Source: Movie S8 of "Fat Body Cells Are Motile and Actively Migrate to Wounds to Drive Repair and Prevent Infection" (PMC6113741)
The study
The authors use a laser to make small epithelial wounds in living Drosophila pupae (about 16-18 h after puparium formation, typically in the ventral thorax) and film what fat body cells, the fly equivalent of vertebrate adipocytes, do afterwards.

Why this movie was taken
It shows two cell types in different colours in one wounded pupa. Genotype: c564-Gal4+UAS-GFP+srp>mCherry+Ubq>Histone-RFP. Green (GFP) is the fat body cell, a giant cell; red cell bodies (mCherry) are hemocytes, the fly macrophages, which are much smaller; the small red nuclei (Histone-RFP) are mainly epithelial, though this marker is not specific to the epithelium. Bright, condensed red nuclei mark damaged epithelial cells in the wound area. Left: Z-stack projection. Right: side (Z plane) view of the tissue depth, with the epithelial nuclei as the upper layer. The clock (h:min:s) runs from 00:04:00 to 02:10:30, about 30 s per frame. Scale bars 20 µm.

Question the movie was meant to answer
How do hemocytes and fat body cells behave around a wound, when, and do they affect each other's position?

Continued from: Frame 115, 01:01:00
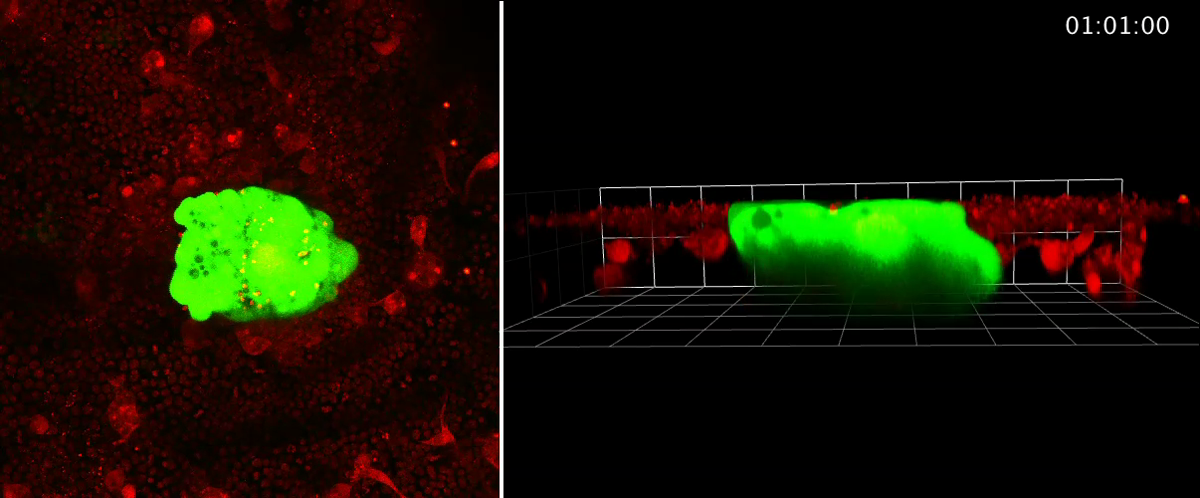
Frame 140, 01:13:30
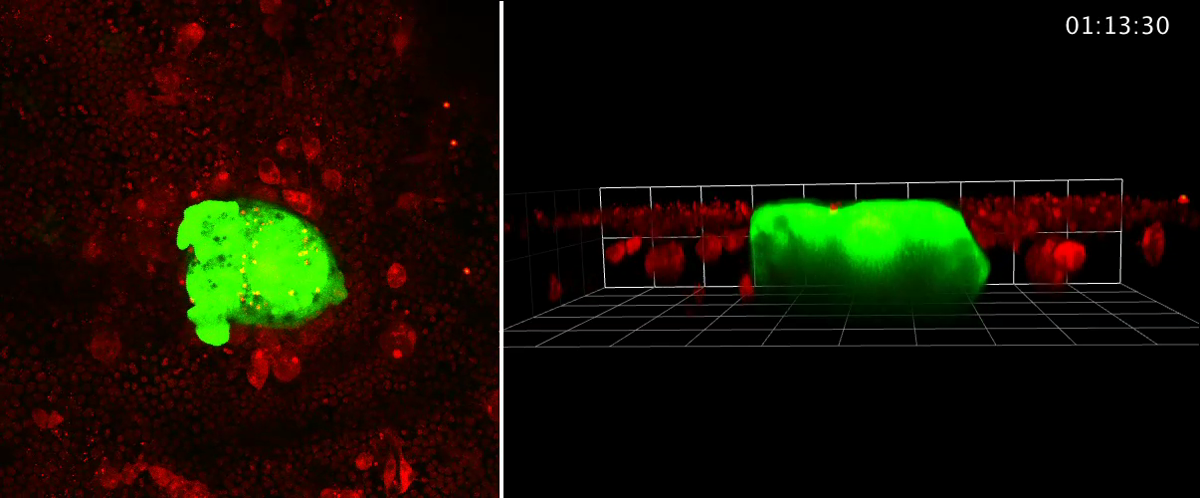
The fat body cell stays over the wound while its margin keeps reshaping. The deep knob swells by 01:03:00 into a large lobe that swings sideways, carrying a GFP-free space, probably a lipid droplet. It then flattens and is drawn into the body by about 01:09:30, without taking the cell along. This fits cortical contraction pushing cytoplasm outward while the cap stays anchored.

On the opposite side, smaller knobs merge into two bright, shallow lobes extending along the epithelium, while the edge between them draws back. The cap has passed its widest: its bright area near the epithelium falls by almost a fifth, so the cell has begun to trade spreading for retraction. Most condensed puncta barely shift, so the central wound contact is probably stable, but two beside the retreating edge follow it inward by about 7 µm. Sealing remains unproven.

Hemocytes become more evident around the occupied wound: several rounded cells gather along both flanks, and one rests against the cell's edge. Bright inclusions in some may be engulfed debris. They work at the periphery, and none visibly displaces the fat body cell.

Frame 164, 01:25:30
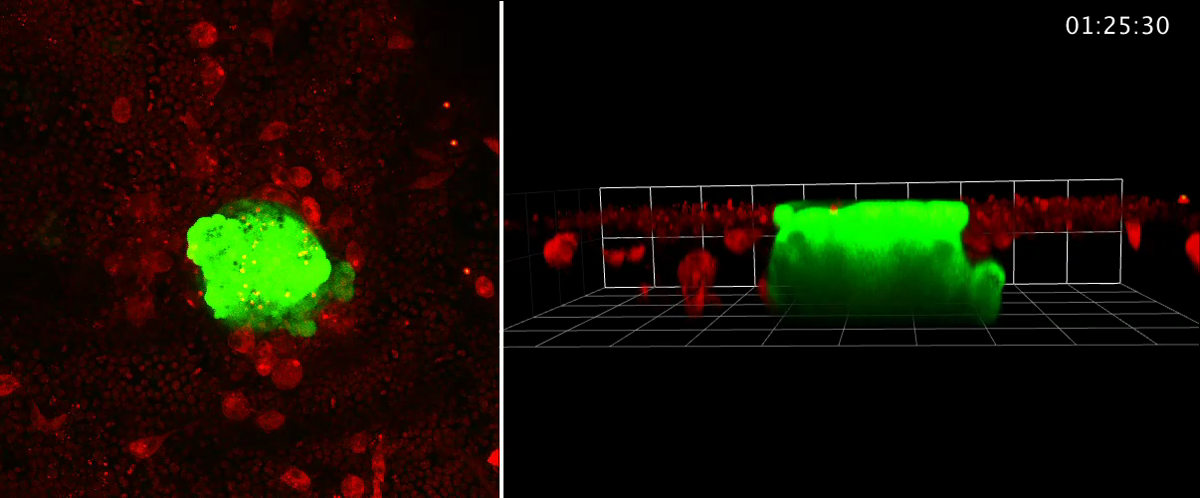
The fat body cell gathers in its spread over the wound: it takes in its uneven side lobes, and its cap, though still against the epithelium, loses about a fifth of its bright area. By 01:15:30 the cap's sloping shoulder has filled out to a steep edge, which then holds. On the opposite side, the two shallow lobes break into small knobs by 01:17:30, then merge and partly draw back, leaving a rounder, scalloped margin. From 01:23:30 the cap's rim clearly overhangs the narrower body just below, as expected if the contact zone is adherent while deeper cortex contracts. Condensed puncta remain in place beneath it, so the centre still holds while the outer contact recedes; a tight seal is still unproven.

The deep cortex stays active. A dim lobe appears at 01:21:30, and a broad deep bulge at 01:23:30 narrows to a knob by 01:25:30, without moving the cell.

A deep hemocyte approaches and abuts the fat body cell by 01:17:30, but the bulge then occupies that space in side view. The hemocyte was probably displaced or hidden. Others stay crowded at the margin, and none regains the covered wound.

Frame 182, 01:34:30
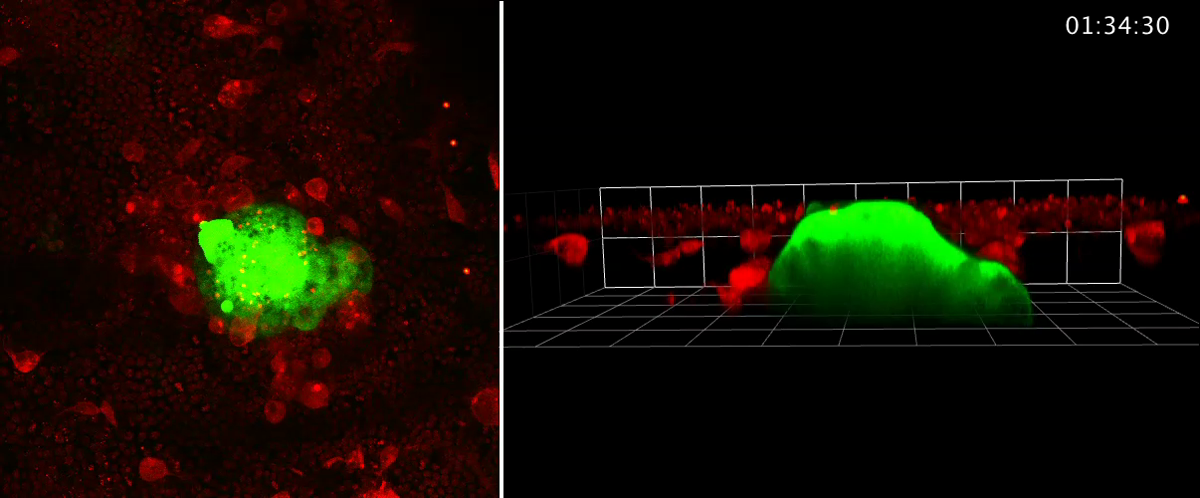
The fat body cell is giving up the outer part of its contact with the epithelium faster than before and shifting its bulk deeper. From 01:27:00 the overhanging rim on the side of the deep knob draws inward, and by 01:34:30 the broad, flat cap has narrowed to a small dome with sloping shoulders. On that side the knob merges into a wide deep lobe that buds repeatedly and ends farther out. Cortical contraction probably squeezes cytoplasm into it while adhesion at the cap's edge weakens.

On the opposite side, small blebs shoot out along the epithelium at 01:27:00 and around 01:33:00, then retract without lasting gain. Condensed puncta at the cap's centre stay put, so central contact probably persists, while a few at the retreating edge follow it inward by 5-7 µm. This could be the start of release or another remodelling phase; the cell hides whether the wound has closed.

Hemocytes move into the space being vacated. Some lie beneath the epithelium above the sloping lobe, and one presses against the opposite deep flank. At the lower edge a rounded hemocyte slides over the cell's flank and, by 01:34:30, extends a thin process toward the nearest condensed puncta. They follow the cap's retreat, and nothing shows that they cause it.

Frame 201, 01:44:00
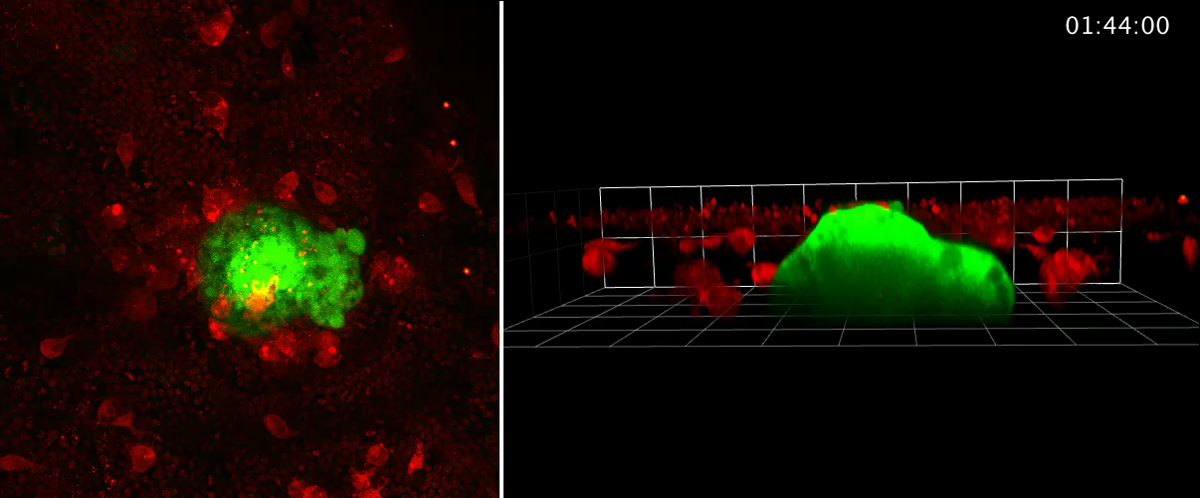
The fat body cell keeps releasing its grip on the epithelium, and a hemocyte crawls back onto the wound. The retreat seen in the last note now comes from the opposite side: the bright lobe there flattens and draws inward, its shoulder against the epithelium lasts until 01:42:30, and by 01:44:00 only a narrow central dome remains. Loss of adhesion while cortical actomyosin contracts would probably explain this. The deep lobe keeps budding and merging, then pulls back slightly and ends in small knobs, without carrying the cell off.

The hemocyte that reached out at the lower edge spreads a ruffled sheet among the condensed puncta by about 01:35:30, still tethered to its rounded body by a neck. The body is drawn in along the neck around 01:40:30, and from 01:41:30 the whole cell lies over the cap's edge, with finger-like extensions by 01:44:00. Protrusion followed by body translocation is active migration, probably between the fat body cell and the epithelium and perhaps toward debris; engulfment is not shown. A neighbouring hemocyte trails a long process from 01:37:30 to 01:41:00. The cap was shrinking before this hemocyte arrived, so entry into vacated space is the simpler reading, but it could still help pry the cap loose.

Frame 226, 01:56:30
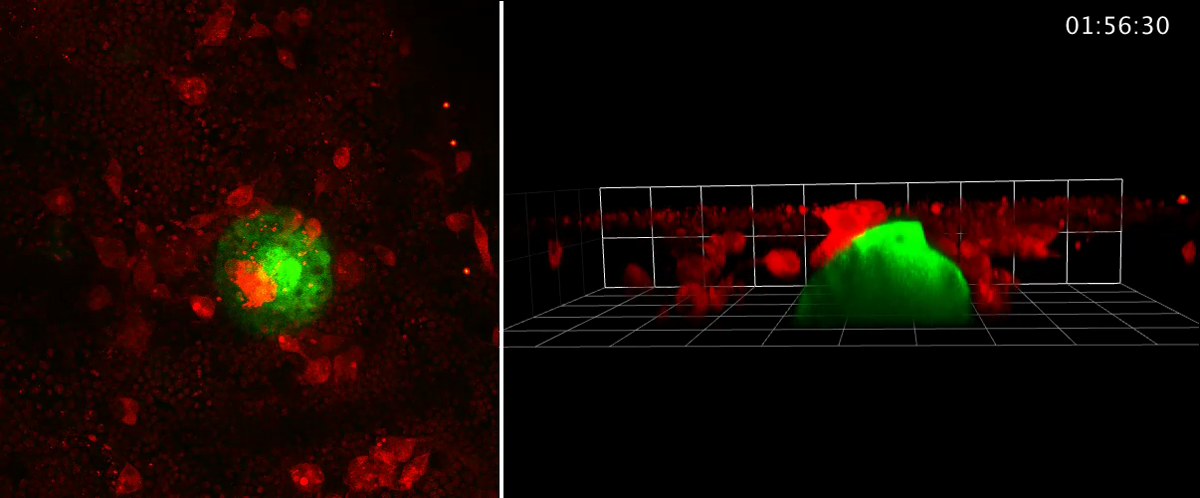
The fat body cell is detaching from the epithelium while at least one hemocyte takes over its contact site. The side view now supports the previous note's guess: hemocyte signal lies between the two from about 01:48:00, first as a thin layer over the cap, then as a thick wedge reaching down the cell's shoulder by 01:56:30. Its fingers broaden into a sheet and then gather into a compact body, consistent with a macrophage crawling in along the wound. Condensed puncta become harder to distinguish where it sits, but masking could explain this as well as engulfment; others persist nearby.

The dome drops mostly by 01:52:30, as the hemocyte layer appears, so active prying and filling of a released gap remain equally possible. A last large bulge at 01:50:00 is drawn in, and the cell rounds into a narrower hemisphere, probably as adhesion is lost and cortical tension dominates. It has not yet swum away. Several lower-edge hemocytes stay behind as its margin recedes.

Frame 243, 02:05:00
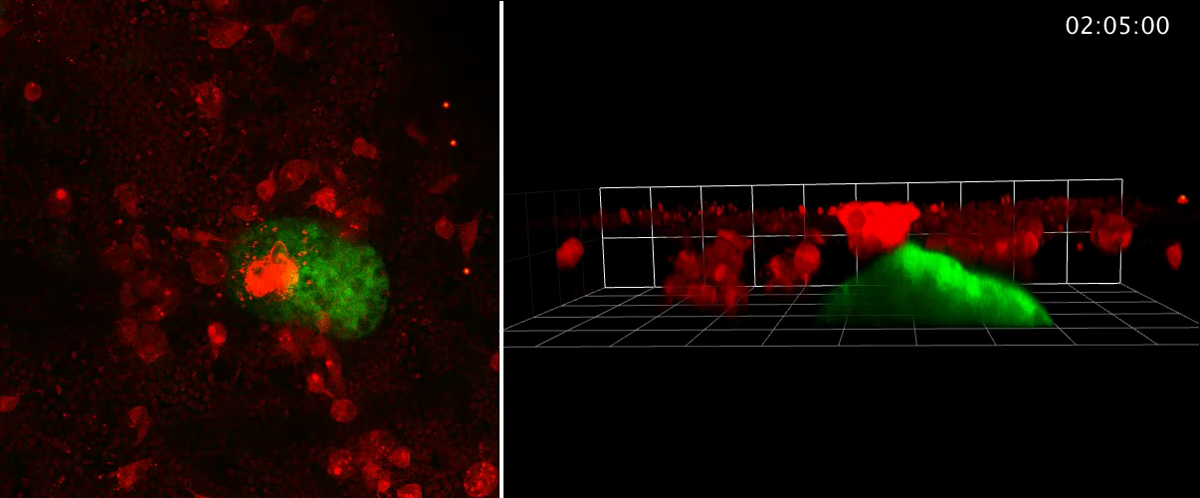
The fat body cell lets go of the epithelium and starts to move off, leaving its contact site to the hemocyte. Its dome first narrows into a steep peak that the hemocyte presses against from one side, as if a last adhesive point were holding. Between 02:02:00 and 02:05:00 the peak sinks below the epithelial layer. The hemocyte meanwhile widens into a flat-topped wedge, spread along the epithelium and tapering onto the cell below. It is in place before the final drop, as prying would require, but the contact had been shrinking long before it came, so filling a gap as adhesion fails explains the sequence equally well.

A deep lobe pushes out away from the hemocyte by 02:01:00, partly withdraws, then returns much larger by 02:05:00. The rear has followed only slightly, so the cell has mainly lengthened: probably the front-first, contraction-driven push seen on arrival, now directed off the wound.

A dark round inclusion in the hemocyte could be a phagocytic vacuole. Condensed puncta persist around it, so clearance is incomplete.

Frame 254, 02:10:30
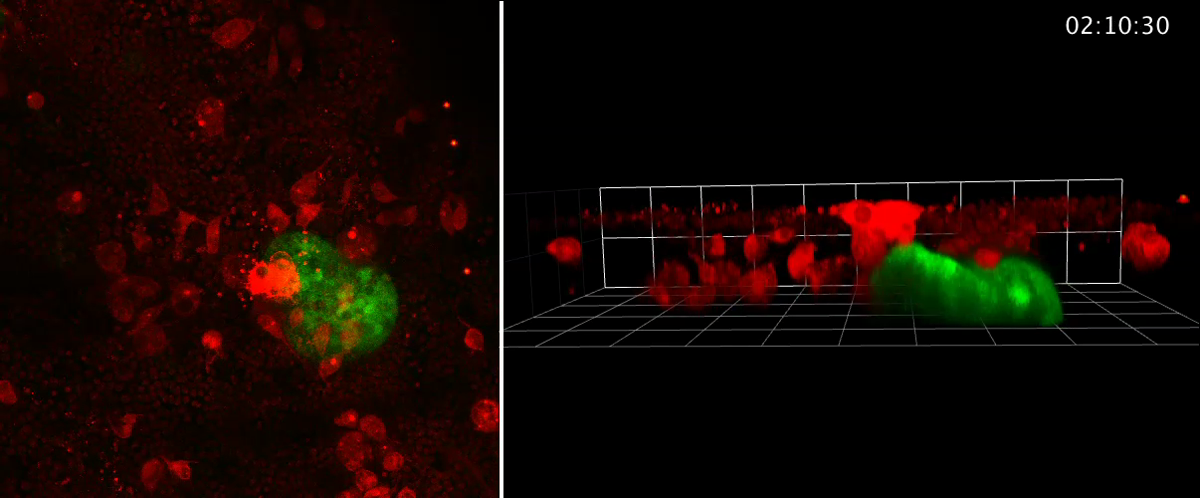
The fat body cell now actively leaves the wound by the lobe-and-follow movement that brought it there. Around 02:08:00 a large lobe pushes out sideways, past hemocytes at its lower edge. Cytoplasm then fills the lobe while the rear drains and withdraws from the wound, giving true displacement rather than the mainly lengthening seen in the last note. A saddle divides two humps by 02:09:30, so a cortical actomyosin wave is probably squeezing contents forward again. Hemolymph flow alone would not easily explain the turn and reshaping.

The wound hemocyte stays anchored against the epithelium, while hemocyte signal extends deeper along the departing cell's flank. This fits pushing or simply filling vacated space. Another hemocyte nestles in the saddle, probably as the cell bulges around it.

Condensed puncta emerge beyond the retreating edge, so debris remains and closure is still unproven. Overall, hemocytes occupied the rim first, the fat body cell displaced or covered many, and at least one reoccupied the wound before it left.

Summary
The wounded epithelium overlies a fluid-filled cavity shared by small, motile hemocytes and one giant fat body cell. At 00:04:00 hemocytes occupy the wound rim and the fat body cell already touches the margin with one lobe. From about 00:08:00 it advances in front-first steps with partial slippage, at a net rate of about 2 µm/min. A waist shifting rearward suggests actomyosin contraction squeezing cytoplasm forward. Rim hemocytes meanwhile spread into the open wound, filling almost half of what is left uncovered by 00:23:00. By 00:33:00–00:36:00 the fat body cell underlies nearly the whole wound and the hemocytes are outside it. It then spreads until about 01:01:00, probably adhering, and carries many condensed puncta outward. A tight seal is not shown.

The cap shrinks gradually after 01:01:00 and faster from about 01:27:00. A hemocyte reaches under the receding edge from 01:34:00–01:35:30 and crawls in by 01:41:30. From 01:48:00 side views place it between the cell and the epithelium. The fat body cell's peak drops away by 02:05:00, and by 02:10:30 the cell is leaving, lobe first. At least one hemocyte holds the site among remaining puncta. Wound closure cannot be judged.

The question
The movie answers this partly. Order and timing are clear for this wound: hemocytes are at the rim first (00:04:00) and move inward until about 00:25:00; the fat body cell covers about a third of the wound by 00:11:00, about half at 00:19:30 and nearly all by 00:33:00; a hemocyte re-enters as it withdraws (01:34:00 to 02:10:30). Initial recruitment to the rim is not shown, because hemocytes were already there in the first frame, but their later spread into the wound is. In another movie of the same study, hemocytes gather and fill the probable wound area before a fat body cell reaches it, so they do not appear to need it.

Mutual effects are less certain. As the fat body cell swells and spreads, hemocytes are covered, flattened or driven to its edge, so displacement by the larger cell is well supported. The reverse is only suggestive: a hemocyte is in place before the final detachment, but the cap had been shrinking for about half an hour before it entered. One animal without perturbation cannot separate prying from gap filling.

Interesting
1. The fat body cell alternates between stepwise travel and stationary spreading. Later work on unwounded pupae found that these cells swim in the hemolymph, driven by cortical actomyosin waves that travel to the rear, and slow down when myosin II is inhibited [PMC12148041]. The travelling waist fits that mechanism; adhesion at the wound is the added step. Confidence: moderate to high for contraction and swimming, lower for adhesion. Test: image myosin II and F-actin through arrival, and deplete integrins in the fat body.

2. A hemocyte sends a protrusion under the receding cap, pulls its body in, and sits between the fat body cell and the epithelium before the last contact fails. It could pry, signal release or reach debris. Confidence: high for insertion, low for cause. Test: ablate hemocytes genetically, or that one by laser, and compare dwell time; block hemocyte motility.

3. Condensed puncta move outward as the fat body cell spreads (about 00:29:00–01:01:00), some by more than 10 µm, while the surrounding epithelium hardly shifts. The cell therefore probably sweeps debris toward its margin, where hemocytes wait, although many puncta persist until it leaves. Confidence: high for outward movement, low for handover or engulfment. Test: label apoptotic debris and phagosomes with a pH sensor, and track debris with and without fat body cells.

